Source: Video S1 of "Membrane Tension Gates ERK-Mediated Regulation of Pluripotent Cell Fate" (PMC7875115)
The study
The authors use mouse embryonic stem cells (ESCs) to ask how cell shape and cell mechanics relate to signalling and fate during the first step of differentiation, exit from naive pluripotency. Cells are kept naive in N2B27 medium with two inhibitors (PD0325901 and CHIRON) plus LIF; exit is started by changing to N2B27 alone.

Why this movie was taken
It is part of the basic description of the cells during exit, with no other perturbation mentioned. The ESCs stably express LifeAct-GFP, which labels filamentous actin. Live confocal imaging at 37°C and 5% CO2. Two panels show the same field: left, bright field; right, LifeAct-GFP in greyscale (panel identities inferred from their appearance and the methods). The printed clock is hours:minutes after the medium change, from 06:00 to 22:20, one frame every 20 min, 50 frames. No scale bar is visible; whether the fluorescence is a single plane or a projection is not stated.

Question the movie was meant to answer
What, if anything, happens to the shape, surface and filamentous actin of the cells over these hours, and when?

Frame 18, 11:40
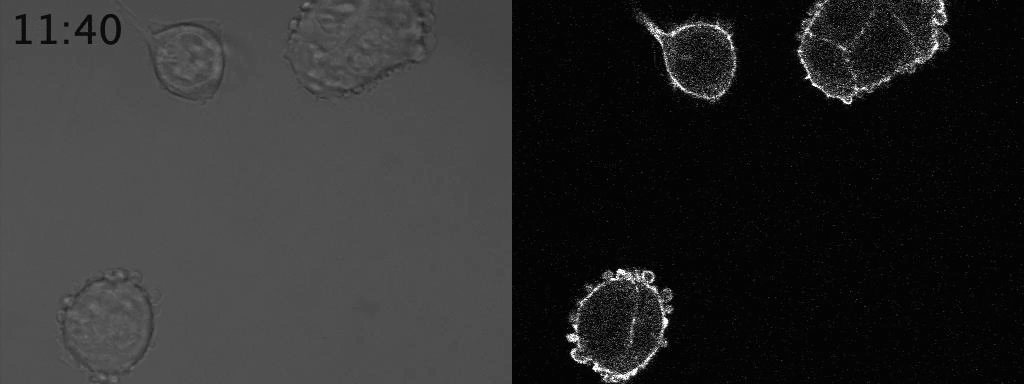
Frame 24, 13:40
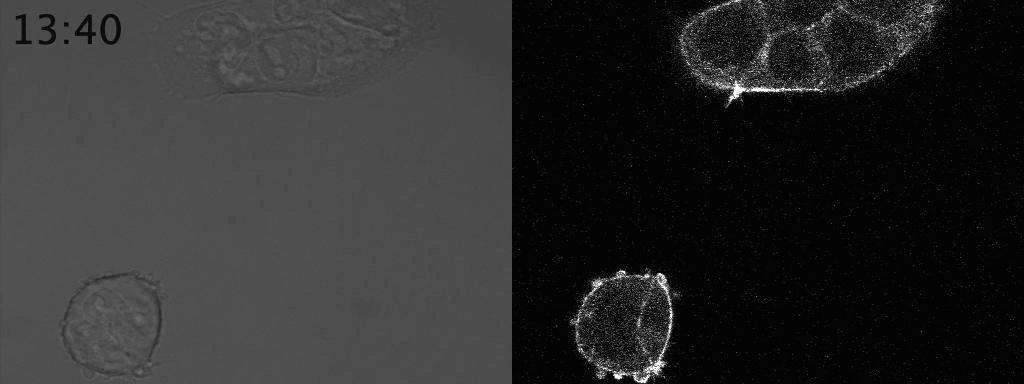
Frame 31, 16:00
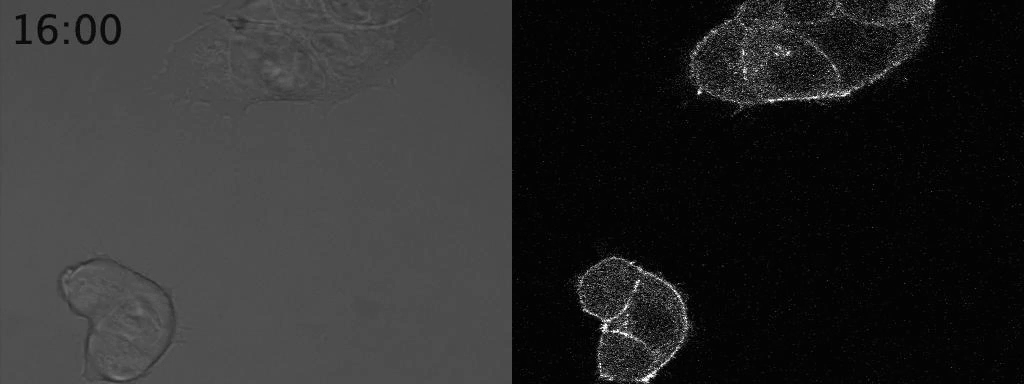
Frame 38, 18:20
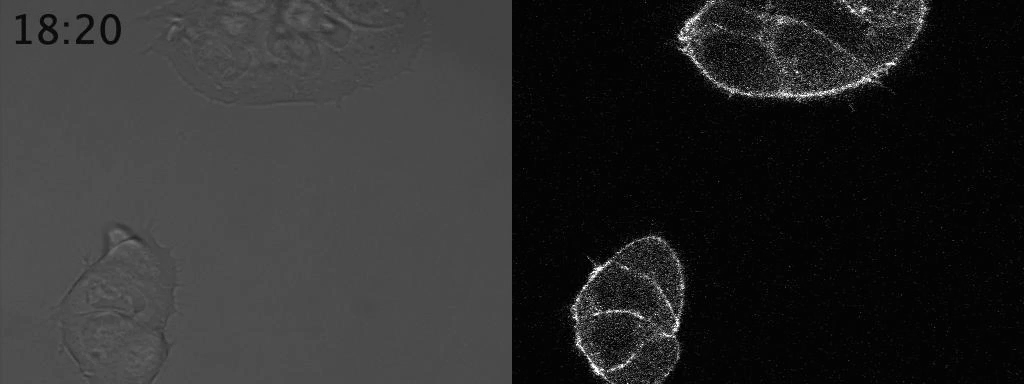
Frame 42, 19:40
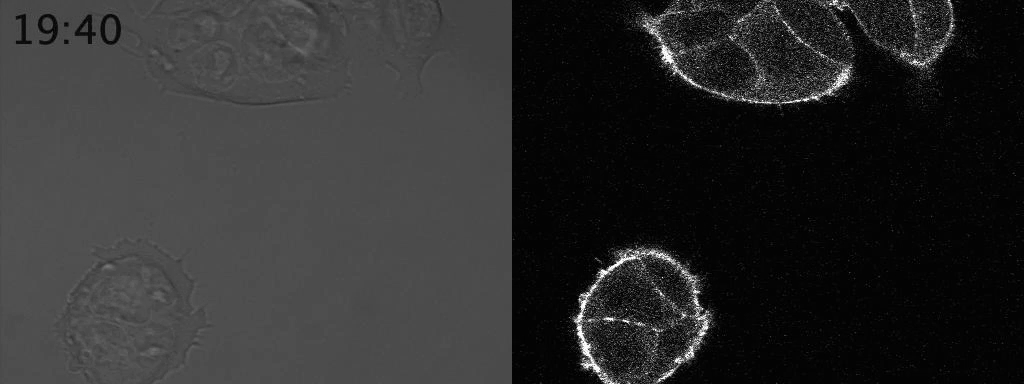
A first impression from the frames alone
Groups seem to switch as units: abrupt within a group, hours apart between groups. Frames: the cluster's visible edge goes from blebs at 11:40 to spikes at 12:00-12:20 and a smooth margin at 13:00. The isolated cell had lost its bleb ring by 10:40. The lower group remained bleb-prone to 17:40 and began to spread at 18:20, with a skirt reaching around most of its visible margin by 19:40. All share the medium. Inference: a local variable such as junctional coupling, substrate contact, lineage history or secreted factors may set a group-wide threshold. Asynchronous exit is known, so the added point is the apparent coherence inside each group.

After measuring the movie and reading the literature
Stem cell groups spread hours apart, not strictly together
Three of three stem cell groups in one field stopped bubbling and spread at different times, about 10.5, 12 and 18 hours after the medium change; of the two groups with several cells, one changed its visible edge within about 40 minutes, while the other spread first on one side, so the movie does not show that groups switch as units.

The deciding tests cannot be run here: there is one field, with two multicellular groups and a single cell, no pedigree at the start, no fate marker and no perturbation. What follows is description.

As mouse embryonic stem cells leave the naive state they pass from round, through blebbing, to spread. In three of three groups the change came at a different time: about 10:40 in the isolated cell, 12:00-12:20 in the cluster and 18:00-18:20 in the lower group. The isolated cell's bleb ring was brief, chiefly at 10:00.

Unit behaviour is not shown. The cluster came close: at 12:00 the lower tip had spikes while both shoulders still had blebs, and by 12:20 all blebs were gone. That is about four cells at a cropped margin, judged by eye; the automatic score could not time it.

The lower group did not spread as one. Its right cell looked mitotic at 18:00 and had divided by 18:20. A direct measure of skirt width gave 22 pixels at the upper right at 18:40 but 2-3 at the right and left; the right reached 11 at 20:20 and the left stayed within its earlier noise. A faint left skirt from 19:20-20:00 is visible by eye only.

Several measurements cut the other way. Blebs were lost almost together round this group at 18:00-18:20. The right edge moved inward at division before advancing from 19:00, and this side had already been growing for hours while the left stood still, so uneven adhesion may explain the asymmetry. The left-right difference in blebbing before the switch was not steady.

I infer that cells switch individually and that small groups of probable relatives look partly coherent. Division is a weak candidate for the trigger: one of three group switches coincided with a visible division, and the first of two divisions in the lower group was followed by renewed blebbing. A shared local threshold or mechanical pull remains possible and untested.

The nearest paper opened, PMC7594744, found strongly correlated exit between sisters, generally after a division, using REX1. The source already plots abrupt bleb loss per cell at variable times; its Fig S1B appears to show this lower group at 18h20, and its text notes asynchrony. What is left is that bleb loss and spreading may be timed separately inside a group, seen in one of two. That is a lead of low interest, to be tested by scoring both events for every cell with its pedigree in many colonies.

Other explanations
1. Group-wide local threshold (junctions, secreted factor, substrate): about 20%. FOR: 1 of 2 multicellular groups changed within 40 min; lower-group bleb loss was shared; independent draws from published spread times would put three cells within 40 min in 1-2% of cases (post hoc, six times read by eye). AGAINST: 1 of 2 groups spread one-sidedly. No perturbation, so untested.
2. Mechanical sharing, a spreading or dividing cell changing its neighbours' visible outline: about 15%. FOR: the left pair lost blebs as the right cell rounded and divided. AGAINST: no force or adhesion data; 1 event.
3. Sampling, single plane and cropping as the whole cause of apparent coherence: about 10%. FOR: 20-min steps, cut-off cluster. AGAINST: bright field agrees with GFP.
One-sided adhesion or free space, rather than a difference in state, could also explain the lower group's asymmetry, since its right side grew first anyway. Mitotic smoothing explains 15:40-16:00, not the lasting loss after 18:20.

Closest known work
Nearest: PMC7594744 (passages opened): mouse ESC exit generally after a first or second division; sisters strongly correlated and bridged. Same: exit, kin-correlated timing. Differs: REX1, not surface shape. Left as new: only the separate timing of bleb loss and spreading inside one group, seen in 1 of 2 groups.
PMC5399622 (passages opened): asynchronous exit, abrupt per cell; no group timing in the passages read.
PMC3597536 (passages opened): neighbour-influence rules fit Oct4 loss in embryoid bodies; 3D and not shape.
PMC6173785 (opening only): gap-junction transport and spatial patterning of early neural differentiation.
PMC7875115: the source. Strawbridge et al. 2020, cited in PMC7594744, was not found by my search.

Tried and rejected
Roughness and protrusion scores count spikes and blebs alike and cannot time the cluster. The fixed-centre polar plot was off-centre and clipped. The chance calculation is post hoc. My earlier reading that spreading started as a right-edge advance at division is withdrawn: that edge first moved inward. Division as a general trigger was narrowed to 1 of 3 groups. mmc4 and mmc5 cannot serve as group replicates.

